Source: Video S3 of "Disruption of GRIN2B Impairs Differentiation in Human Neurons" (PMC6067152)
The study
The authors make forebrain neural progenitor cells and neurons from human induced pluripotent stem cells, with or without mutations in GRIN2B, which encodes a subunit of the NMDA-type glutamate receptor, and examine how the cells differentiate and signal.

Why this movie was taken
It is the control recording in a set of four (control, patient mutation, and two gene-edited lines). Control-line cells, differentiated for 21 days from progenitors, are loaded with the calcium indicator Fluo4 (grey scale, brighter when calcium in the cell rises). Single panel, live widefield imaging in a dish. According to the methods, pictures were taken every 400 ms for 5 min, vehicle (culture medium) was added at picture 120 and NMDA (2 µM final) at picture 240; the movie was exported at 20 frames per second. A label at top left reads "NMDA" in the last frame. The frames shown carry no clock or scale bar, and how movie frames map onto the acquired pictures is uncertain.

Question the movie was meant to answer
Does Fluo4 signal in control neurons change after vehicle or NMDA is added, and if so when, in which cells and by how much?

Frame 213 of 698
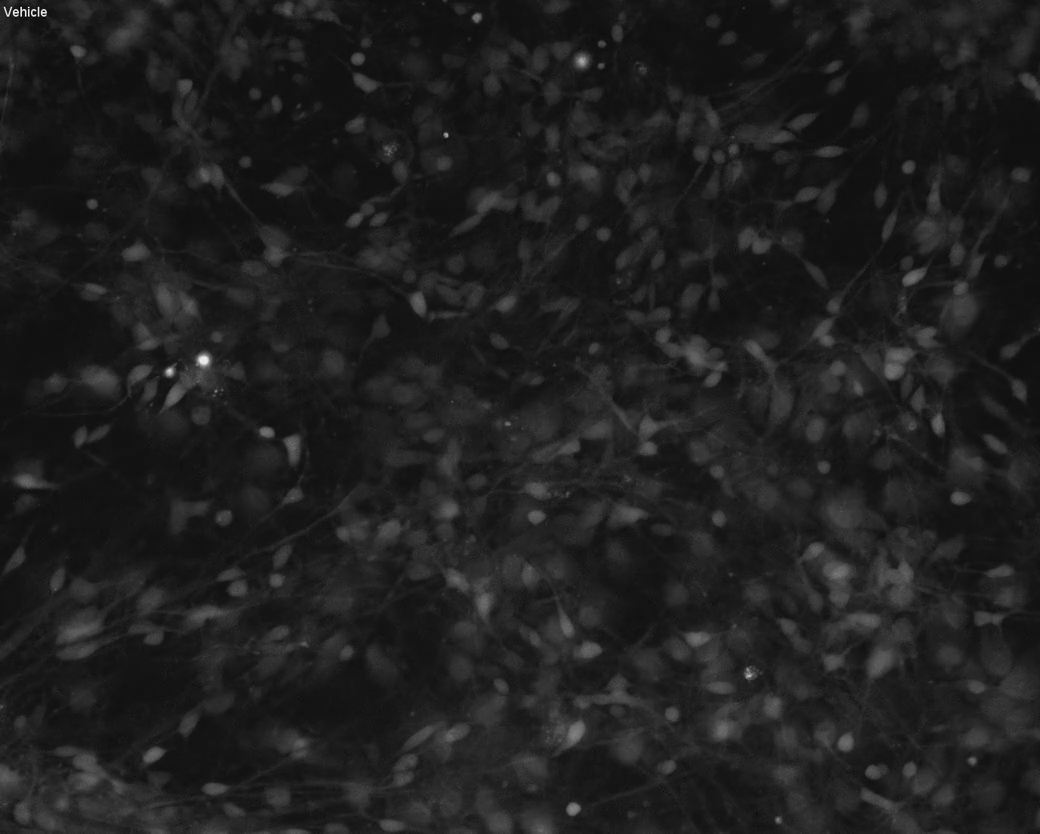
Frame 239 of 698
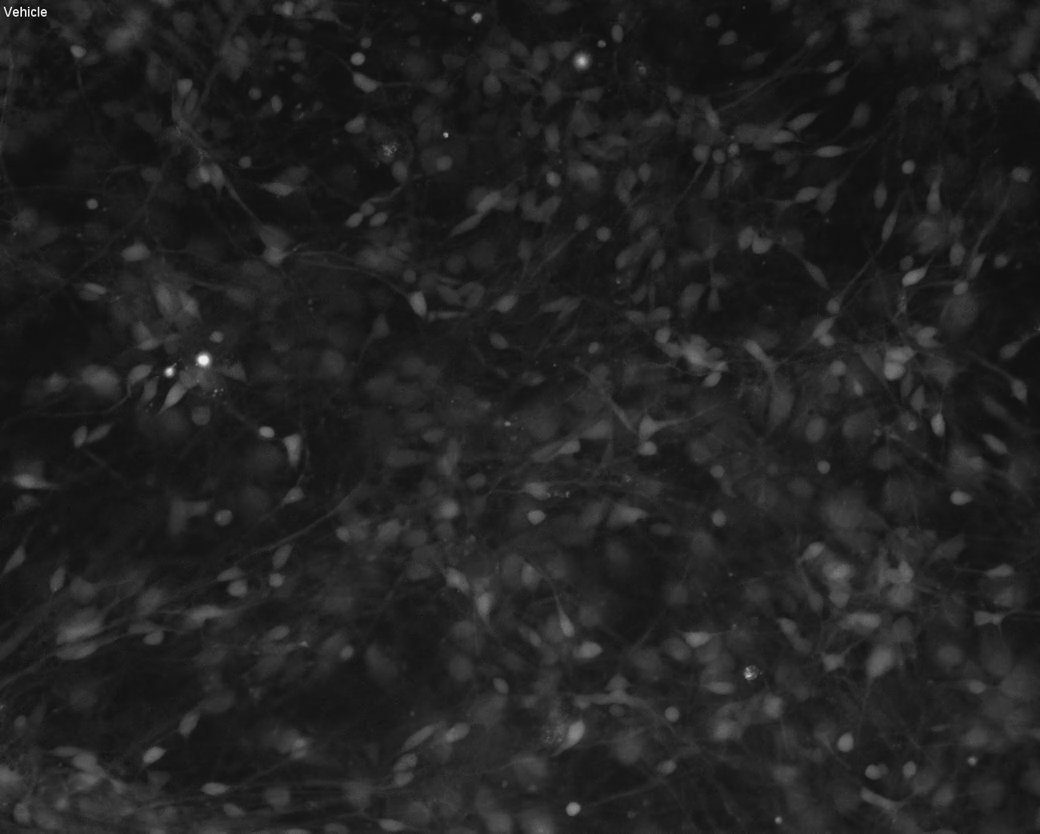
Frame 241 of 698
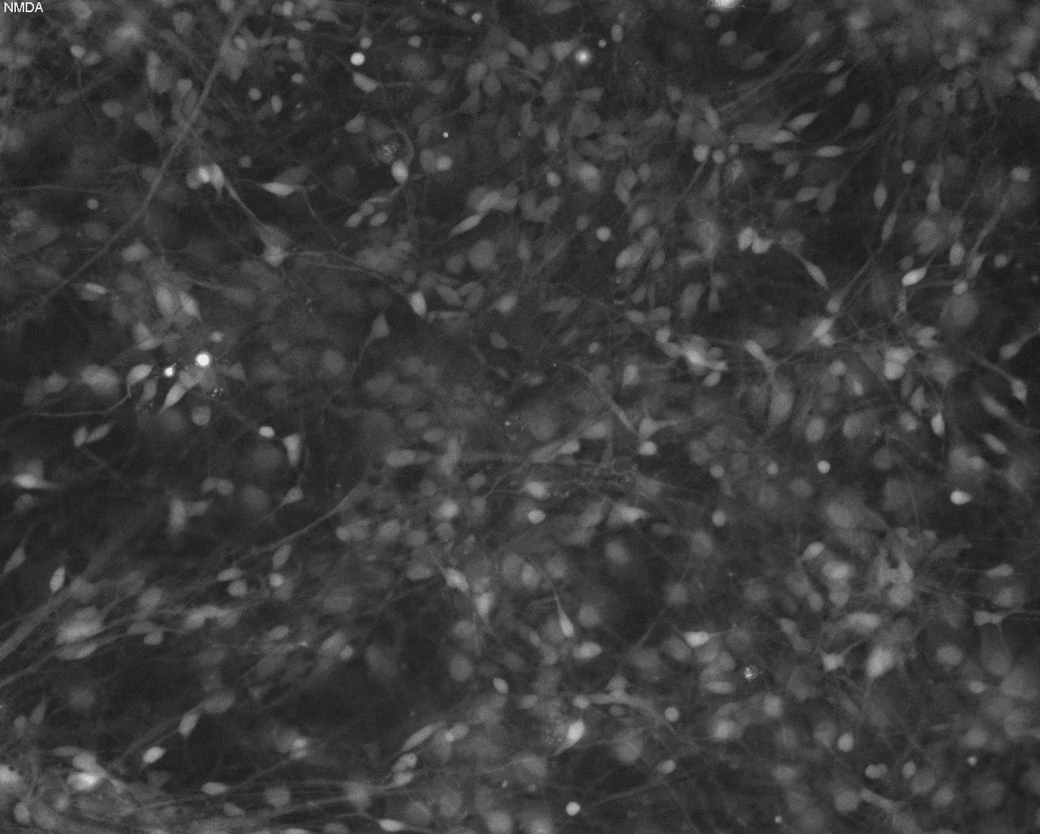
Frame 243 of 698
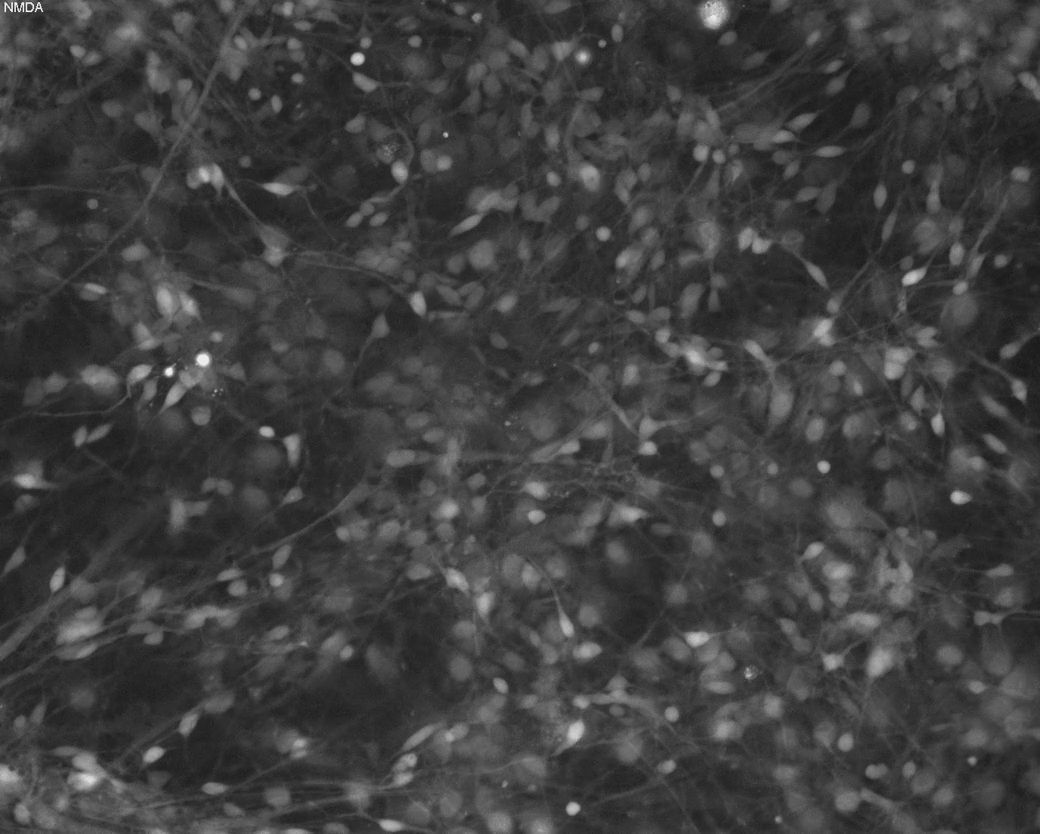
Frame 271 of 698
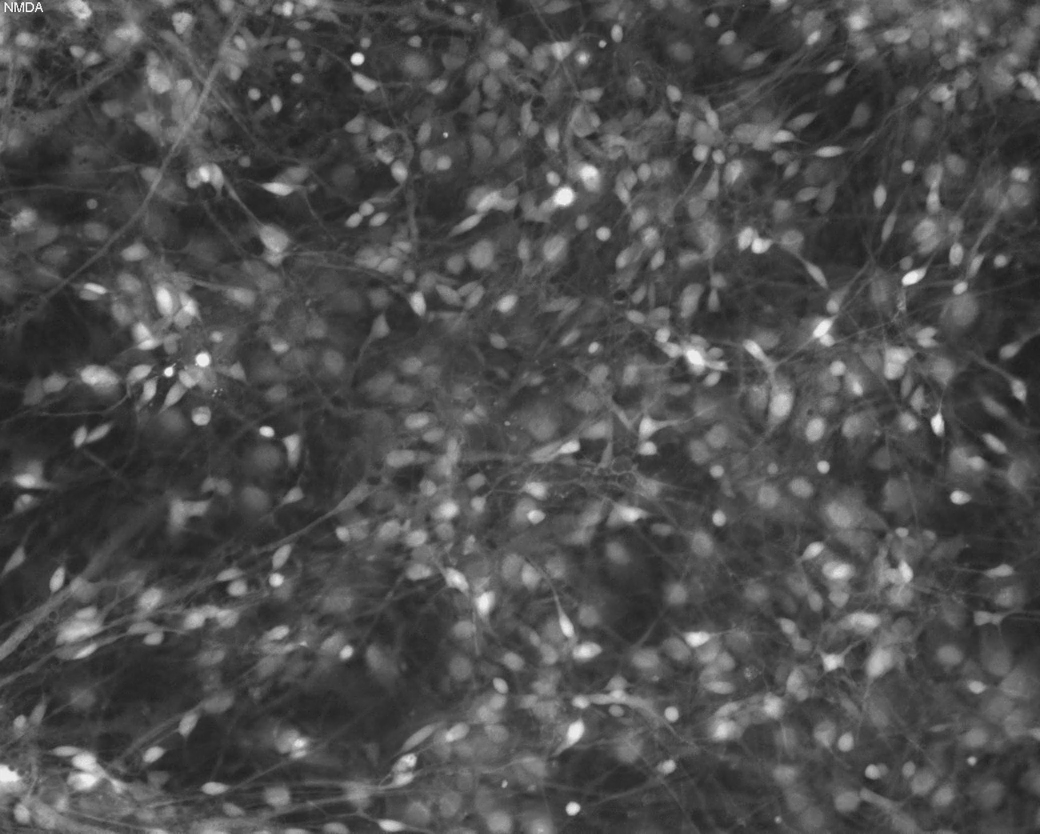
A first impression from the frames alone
Nearly every soma responds to only 2 µM NMDA in a young and probably mixed culture. The frames show both spindle-shaped and pale round somata brightening after NMDA; the notes' tracking puts this at about 96 per cent of somata, with no obvious non-responding class. A day-21 culture probably still contains progenitors, and magnesium block should limit entry at a low agonist dose, so a patchier response would be expected. Inference: functional receptors may already be nearly universal, the cells may be depolarized at rest, magnesium may be low or co-agonist plentiful in the medium, or a few strongly responding cells may recruit the rest by releasing glutamate. Out-of-focus light from responders and the focus change at addition could inflate the responder count.

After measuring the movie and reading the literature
Nearly all visible day-21 cells brighten after NMDA
In one well of three-week-old human neural cells, 306 of 325 dye-loaded cell bodies seen beforehand brightened by more than a quarter within seconds of a nominally low dose of NMDA, but no receptor blocker or cell marker was used, so which receptor and which cell types are responsible is untested.

What is missing comes first. No receptor blocker, no marker on the imaged cells and no second control well exist, so the cause of the response and the identity of the cells are untested.

The first reader noticed that almost every cell body brightened after a low dose of NMDA. That is seen. I detected 325 cell bodies before the drug and measured each against its own surroundings; 306 rose by more than a quarter, typically 2.3-fold. A size-matched band-pass gave 93.6% of 326: 90% of small sharp cells, 97% of large soft ones. Of 13 cells that did not rise, most look like dead bodies or puncta; three or four could be pale living cells.

Several measurements cut against a clean reading. Adding vehicle was also followed by a rise: about a third of cells gained more than a quarter, the median cell about 15%, partly perhaps because the early frames are clipped at black. My first version understated this. The NMDA rise is still far larger: its lower quartile, 1.88-fold, lies above the vehicle's 95th percentile, 1.42. About 19% of points between cells pass the simple threshold, so haze adds some responders, but focus did not shift.

The response is synchronous, without a front or clusters. That argues against slow recruitment, not against synaptic recruitment faster than the sampling.

Other movies vary. The same measure gives 76% in the patient movie, 86% in the movie titled RD and 3% promptly in the one titled LOF; S1 has almost no prompt responders, but S2 already has 61% at the step. So the control fraction is highest but not categorically different from every other movie. The RD and LOF titles appear exchanged relative to Figure 6; if the figure is right, the line with both GRIN2B copies edited still has 86% responders.

Why not patchy? The authors' stains show a largely neuronal culture with few glia, though at day 30. Soft cells are probably mostly out-of-plane neurons; that is inference. Cells sat in differentiation medium of unstated magnesium and glycine, and 2 uM is a nominal final dose.

The paper plots the mean and shows stills but not the fraction or synchrony. The nearest opened paper finds about half of day-24 cells responding at 50 uM NMDA; another finds about 15% responding to saturating glutamate at three weeks. What is left as new is a higher count at a lower nominal dose, in one well. APV and tetrodotoxin in defined magnesium, with dose steps and markers on the same cells, would settle it.

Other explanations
(1) Recruitment by glutamate release or firing, about 20%, may coexist. For: synchrony; EPSC frequency rises with NMDA (Fig 6C-E). Against: no gradient or clustering, 2 late cells; sampling every second picture (0.8 s by Methods) cannot exclude fast synaptic recruitment. Untested: tetrodotoxin, AMPA block.
(2) Addition artefact (mechanical, mixing, pH, dose overshoot), about 15%. For: a step follows vehicle too, in every movie, and about a third of control cells rise >1.25-fold across vehicle. Against: NMDA 25th percentile (1.88) exceeds vehicle 95th (1.42); the rise lasts >400 frames; mmc7 shows only 3% after its addition. Overshoot above 2 uM stays possible.
(3) Out-of-focus light inflating the count, about 5% as main cause. For: ring background rises 37 levels; 18.7% of non-soma points pass. Against: 94% by local contrast and by band-pass, no focus change. Confocal not available.
(4) Responding pale cells are progenitors or glia: cannot be tested here; treated as unlikely from the D30 stains only.

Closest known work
Nearest: PMC8113295 (opened), human stem-cell mixed cortical cultures, day 24. Same: age, calcium assay, per-cell responder threshold (dF>=9). Differs: NMDA effective only at >=10 uM, about half of cells at 50 uM; 78% at 10 uM glutamate; added glycine or D-serine made no difference; ketamine blocked it. PMC3725411 (opened): human ES neurons, 13-15% respond to 200 uM glutamate at 2-3 weeks, 54% at 4, 73-78% at 6-8; NMDA rise blocked by APV at 8 weeks. PMC8661903 (opened in passages): day 30-42, Fluo-4, NMDA up to 300 uM with 100 uM glycine, MK-801 arm; no responder percentage found. Source PMC6067152 (opened): means only. Left as new: only the higher responder fraction (306 of 325) at a nominal 2 uM in one well.

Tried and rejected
Display gain change (bright debris falls, no saturation); focus jump; haze alone; slow wave or cluster recruitment; a large living non-responder class (13 of 326, mostly dead-like bodies or puncta; 3-4 remain possible); detection bias alone (pre-NMDA detection still 94%). Dropped from my first version: 'vehicle moves almost no cells' and 'S2 responds only late', both contradicted by a check.

